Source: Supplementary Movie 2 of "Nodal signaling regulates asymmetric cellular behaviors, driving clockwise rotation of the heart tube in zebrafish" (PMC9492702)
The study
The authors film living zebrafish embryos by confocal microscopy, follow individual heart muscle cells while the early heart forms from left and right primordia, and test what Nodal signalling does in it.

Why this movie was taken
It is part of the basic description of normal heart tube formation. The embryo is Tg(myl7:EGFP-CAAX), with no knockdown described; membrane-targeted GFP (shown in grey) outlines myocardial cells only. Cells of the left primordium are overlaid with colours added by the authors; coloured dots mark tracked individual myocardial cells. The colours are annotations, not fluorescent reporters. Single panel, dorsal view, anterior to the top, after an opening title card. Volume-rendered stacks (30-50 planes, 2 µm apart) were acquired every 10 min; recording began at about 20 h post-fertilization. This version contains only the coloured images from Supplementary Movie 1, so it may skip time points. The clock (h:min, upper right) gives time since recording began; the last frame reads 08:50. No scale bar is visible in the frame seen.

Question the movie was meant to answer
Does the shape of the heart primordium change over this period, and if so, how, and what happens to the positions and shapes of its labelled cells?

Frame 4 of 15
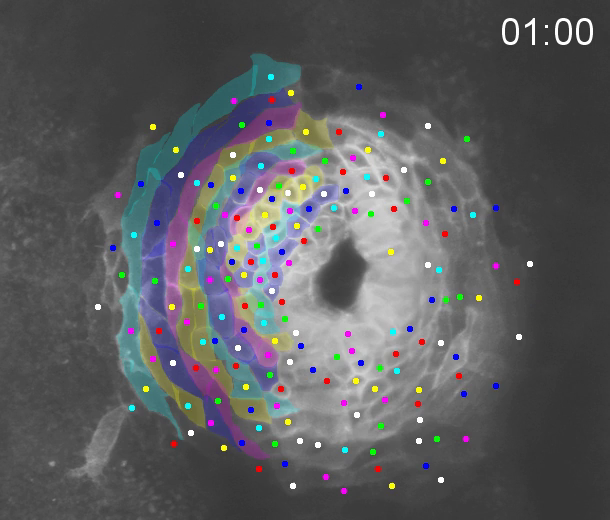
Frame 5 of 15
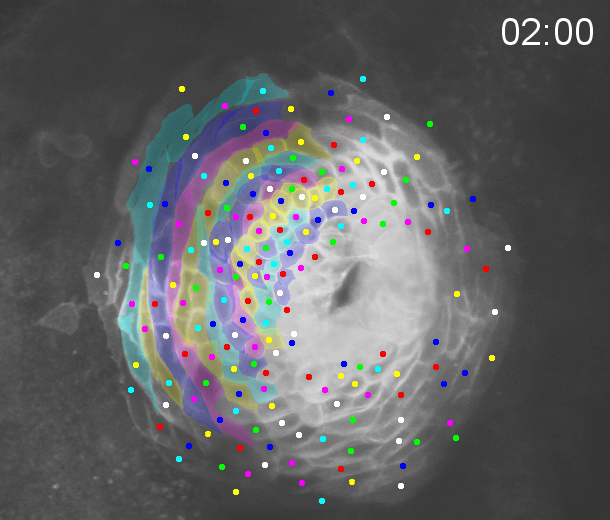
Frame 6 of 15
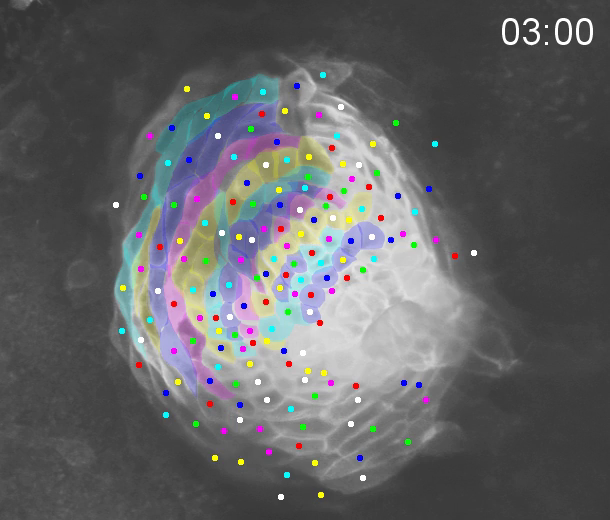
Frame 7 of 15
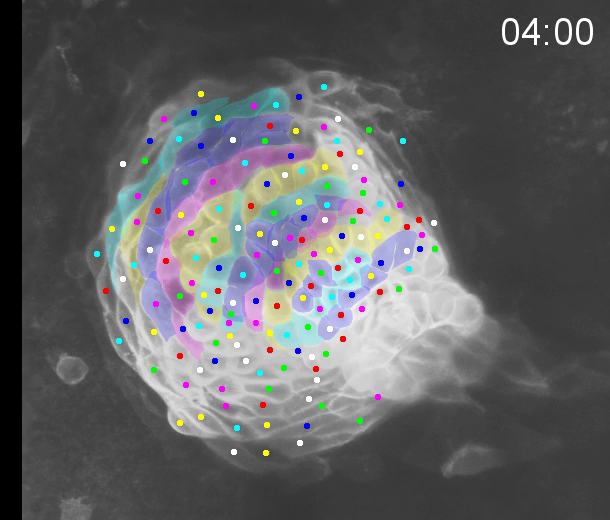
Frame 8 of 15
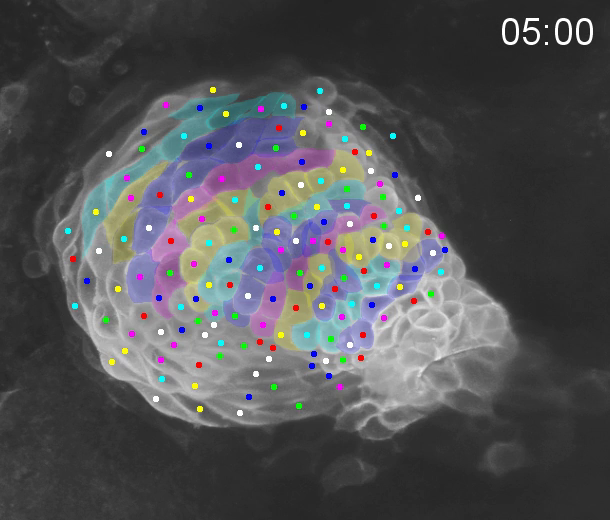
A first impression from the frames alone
Neighbour exchange seems confined to an early window, then the left sheet turns as a coherent epithelium. In the frames, arcs bunch, pinch and become interspersed up to about 05:00. The side-by-side arrangements then persist almost unchanged to 08:50, although the posterior rim keeps sweeping and the tube keeps narrowing. The notes estimate that about a tenth of tracked contacts were lost per hour before 05:00 and 2-5% after. Inference: the tissue may switch from a more fluid state that converges and extends to a more solid state that bends and rolls. The background does not predict a timed switch, and Nodal could set either phase.

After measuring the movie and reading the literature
Heart cells swap neighbours early, then largely stop
In one filmed zebrafish embryo, heart muscle cells slipped past one another mainly in the first few hours of tube formation and later mostly kept their neighbours, a sequence the authors had already measured and reported.

What could not be shown comes first. Counts of lost contacts fall over time in only one of the two normal embryos examined. True membrane contacts in 3D, and any measure of stiffness, cannot be had from these projected movies. No sharp switch at five hours is visible.

The first reader saw heart muscle cells of the left primordium change neighbours before about five hours and then keep their arrangement. I followed the authors' cell dots in Movie 1, the same embryo at 10-minute steps. Lost dot-to-dot contacts fell from 104 of 1083 before 5 h to 36 of 884 after, which matches the reader's estimate.

Part of this is geometry. When the cone tips, at 2-5 h, a smooth deformation without any exchange breaks 6-9% of contacts. Counting only losses that the smooth deformation does not produce leaves 61 of 1083 early and 22 of 884 late, most clearly in the first two hours. Artificial exchanges planted in the data were found about equally often at every hour (73-87 of 100), so the method does not go blind late.

A measure that removes local tilt and shear fell about 2.5-fold in this embryo and about 2-fold in the second (Movie 4). Cell-hours with strong motion went from 204/579 to 46/393 and from 78/384 to 37/345. The second embryo's contact loss did not fall significantly, 46/546 to 42/607, although planted exchanges were detectable there. One spaw morphant showed no early-late difference, with a late rebound; one cardia bifida embryo had too few contacts to judge.

The paper already reports the sequence. It says cells rearrange early, then 'stop exchanging neighbors' and shorten. Fig. 4e plots it for five arrays of one embryo, Fig. 5d shows the same order in left peripheral arrays of three embryos, and Fig. 9 draws it as the summary. Figs 5 to 8 address Nodal. The authors and reviewers acknowledge the 2D limitation.

The reader's fluid-then-solid idea is the only part left over. It is untested, exchange may end simply because its drive ends, and neighbour exchange is reported in the heart tube from 26 hpf (PMC5986786). The 'bends and rolls' phase also omits the cell shortening that the paper measured.

Verdict: a graded decline, partly inflated by projection, seen in both normal embryos by one measure and in one by the other, and already in the source paper.

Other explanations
1. Projection or smooth deformation as the cone tips. For: it accounts for much of the contact loss at 2-5 h. Against: 61/1083 early losses remain against 22/884 late, and the smooth map yields D2min of at most 0.004 where 0.03 is observed. Inflates the early rate; about 10% as sole cause. A 3D test cannot be run on these projections.
2. Tracking or dot-placement error in the crowded early disc. For: worst retention at hour 2; fine-scale height differences and hand placement would add to D2min and are not removed by the smooth-map control. Against: the effect is present at hour 0, with 144 of 165 tracks retained; planted exchanges are found about equally at all times. About 10% as sole cause.
3. Constant exchange rate. For: Movie 4 contact loss, p=0.37 raw and p=0.35 corrected. Against: falling D2min in 2 of 2. About 10% for contacts in general.
4. Fluid-to-solid change. Untested: no recoil, tension or rheology. Exchange may simply lose its driving force. A lasting solid is disfavoured by PMC5986786, with 9 transition states per 100 cells at 26 hpf and exchange from 26 to 54 hpf; those are counts in other embryos. About 8%, in addition to the main explanation.

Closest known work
Nearest: PMC9492702 (source, opened). Same: early rearrangement, later no exchange, plus Nodal knockdown. Different: it measures overlap length of cell arrays, not contact loss or tilt-corrected motion, and does not frame it as fluid to solid. Left as new: only that framing, which is untested.
PMC5986786 (opened): neighbour exchange in the zebrafish heart at 26-54 hpf, transition states falling from 9.0 to 5.5 per 100 cells; later stage, PCP rather than Nodal.
PMC8354640 (opened in part): cardiomyocyte rearrangement during looping; later stage.
Not opened, abstract openings only: PMC12539208 (Nodal and FGF in cardiac progenitor migration); PMC10344780 (mouse neuroepithelium solidifies as rearrangement falls); PMC9340557 (two-stage Xenopus neural tube closure).

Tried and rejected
A global-shift tracker lost many tracks and was replaced by local-shift voting. Raw contact loss alone was not accepted, because a smooth map mimics much of it at 2-5 h. The planted-exchange control (missing from the first version) was run: 73-95 of 100 found per hour in the wild types, so the null in the second embryo is not simply blindness of the measure, though its power to detect a small change is limited. A sharp switch at 05:00, a complete stop of exchange, and a Nodal effect on timing were all dropped for lack of support. Cardia bifida was set aside for too few edges. Membrane segmentation was not tried, since the disc interior looks too bright in these projections to resolve outlines; so true junction exchanges were not counted.

